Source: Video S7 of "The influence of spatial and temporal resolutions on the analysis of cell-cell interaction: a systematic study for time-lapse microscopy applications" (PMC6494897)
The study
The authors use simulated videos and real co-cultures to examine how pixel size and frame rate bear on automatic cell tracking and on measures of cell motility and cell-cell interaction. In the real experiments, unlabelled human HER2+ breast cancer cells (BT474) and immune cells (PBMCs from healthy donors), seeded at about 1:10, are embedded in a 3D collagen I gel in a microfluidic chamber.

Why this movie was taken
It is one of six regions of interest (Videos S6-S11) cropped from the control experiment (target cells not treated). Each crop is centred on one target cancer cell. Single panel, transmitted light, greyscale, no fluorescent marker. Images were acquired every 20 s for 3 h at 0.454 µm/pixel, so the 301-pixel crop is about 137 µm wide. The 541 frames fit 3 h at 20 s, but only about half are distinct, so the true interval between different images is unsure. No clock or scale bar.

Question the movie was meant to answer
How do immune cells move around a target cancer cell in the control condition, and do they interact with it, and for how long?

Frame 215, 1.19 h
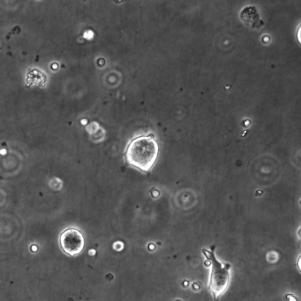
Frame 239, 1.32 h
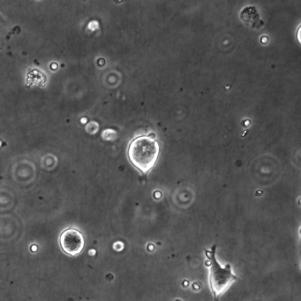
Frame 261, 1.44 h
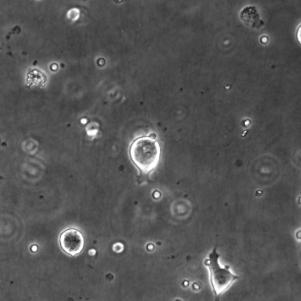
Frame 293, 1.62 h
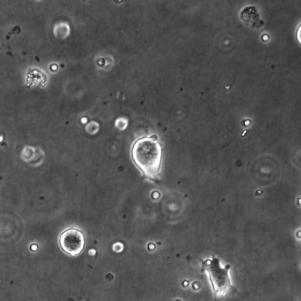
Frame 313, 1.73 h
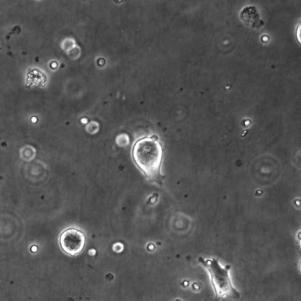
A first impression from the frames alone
One immune cell patrols around a single untreated target for more than an hour without ever stopping there. Seen: the cell followed in the notes shuttles between the neighbouring pair and the target (about 1.1-1.75 h). It enters the outline at one flank, leaves from the other side at about 2.06-2.08 h, meets the lower flank, passes the lower tip and ends on the opposite side before departing at about 2.6 h. Taken together this is close to a full circuit of one cell. The first visitor (0.23 and 0.41-0.47 h) also came back once before leaving. Known: weak adhesion and contact guidance can keep leukocytes near surfaces. Inference: the useful unit may be a bout of area-restricted search made of many short contacts, which a contact-duration measure would count as separate weak events. Chance return or a locally permissive gel path could give the same track, and identity during overlap with the target is inferred.

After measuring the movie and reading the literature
Immune cell lingers around one untreated cancer cell
One immune cell, of two whose visits to this untreated cancer cell were checked, stayed within 4 µm of its outline for about 52 minutes with an 11-minute near-halt, then left; it had lingered as long away from the target, so attraction is not shown.

The question is whether one immune cell patrols an untreated cancer cell, and whether that is a search bout around the target. Contact could not be tested, and tests for attraction came out borderline or negative.

The track is real, for one of two visiting cells examined here. A single round cell can be followed from about frame 129 to 481. It meanders left of the target, visits a neighbouring pair, and reaches the target's left flank near frame 311. It then slides onto the outline, sits superimposed on it, leaves on the right at 371-373, returns to the lower flank, rounds the lower tip, reverses, and departs about 466. It stays within about 4 µm of the outline, and within 15.5 µm of the centre, for about 52 minutes.

Two details need correcting. It does pause: during frames 340-372 it stays within about 2 µm for 11 minutes, among the tightest stretches of its track. And it does not circle the perimeter: it crosses over or under the target and never walks the upper rim. It changes from blurred ring to sharp spot, so depth changes.

The search interpretation is not supported. Mean square displacement is nearly the same near and away up to ten minutes, and larger near the target later. The same cell earlier stayed as long in an equal off-target disc, 164 frames against 161, though that disc includes the pair. Random walks built from its own steps stay this long in 2-16% of runs; random discs in three control movies give a rough 7-17%, with few long tracks. Against this reading, speed is about 10% lower near the target, the tightest windows lie there, and some null values fall below 5%. Chance is favoured, not proven; weak adhesion or scanning remains open.

Among independent fields, S9 shows a similar 47-minute visit, S8 none, and treated S12 is too crowded to judge. That makes two of three control fields. S6 is the same field and event.

The source paper plots this event without discussing it in the passages read. My track falls on the orange and green tracks of Fig. 6a, with the lower-flank passage missing between them. By the paper's definition and simulated 28 µm radius, the visit is one long interaction. Whether the split biased the authors' numbers is untested.

The behaviour is known: NK cells 'motile scanning' make several laps round a target, and naive T cells stay for hours on stimulatory spots while moving. I rate it a new instance of a known kind, of low interest.

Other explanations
Motile scanning or weak adhesion to the target, 0.33. FOR: the slight slowing, tightest windows at the target, repeated returns, one S9 repeat. The track would roughly meet published size criteria for motile scanning: about 115 µm path (2.2 µm/min for 52 min), box about 26 x 20 µm, start to end about 20 µm (my arithmetic; criteria). Those criteria apply to scored contacts, which these are not. AGAINST: contact is not shown; the cell is a blurred ring at f317-335 and sharp and bright at f359-380, so depth changes; MSD shows no confinement.
Chemotactic, area-restricted search, 0.05. AGAINST: equal lingering away from the target, no rise in confinement near it. No gradient was measured.
More than one cell, 0.02: frame-by-frame view shows one in, one out; f340-348 is the weak stretch.
Lasting uptake of the immune cell by the target: excluded, since it leaves at f371-376.
Drift, repeated or spliced frames: no sign of them.

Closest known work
Nearest: PMC3945532 (opened), human blood NK cells with 293T targets in microwells. 'Motile scanning', including a cell making several laps around a target before detaching; 8% of resting and 25% of activated conjugates. Same: a prolonged moving visit to one untreated target, then leaving. Differs: identified NK cells, fluorescence, microwells, contact scored.
PMC5775504 (opened): naive T cells stay for hours on stimulatory spots while moving, and many circle the edges. Same: durable stay without stable arrest. Differs: 2D printed anti-CD3 spots.
PMC8410835 (opened): killer T cells make short contacts that add up over time. Same: accumulation of brief contacts. Differs: antigen-specific cells, damage measured.
PMC5630614 (seen in search only): PBMC motion statistics on chip; not opened.
What is left as new: only this setting, unlabelled blood leukocytes and BT474 in collagen, n = 2 visits, and the split of one visit in Fig. 6a.

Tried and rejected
Two or more cells: not supported by the frame-by-frame view. Half-duplicate frames: rejected. S6 as a repeat: rejected, same field. Confinement by the target: MSD and own-track disc controls found none, though speed fell about 10% and the tightest windows are there. Random-walk null: borderline, dependent on block length and radius. Automatic population tracking: fragmented, few long survivors, used only as a rough base rate; it was not validated on this cell. Not done and no calls left: one-cell residence in S12, controls S10 and S11, treated S13-S18, a 3D null, and a count of all visitors to every target. Not possible here: contact (needs dye or z-stack).

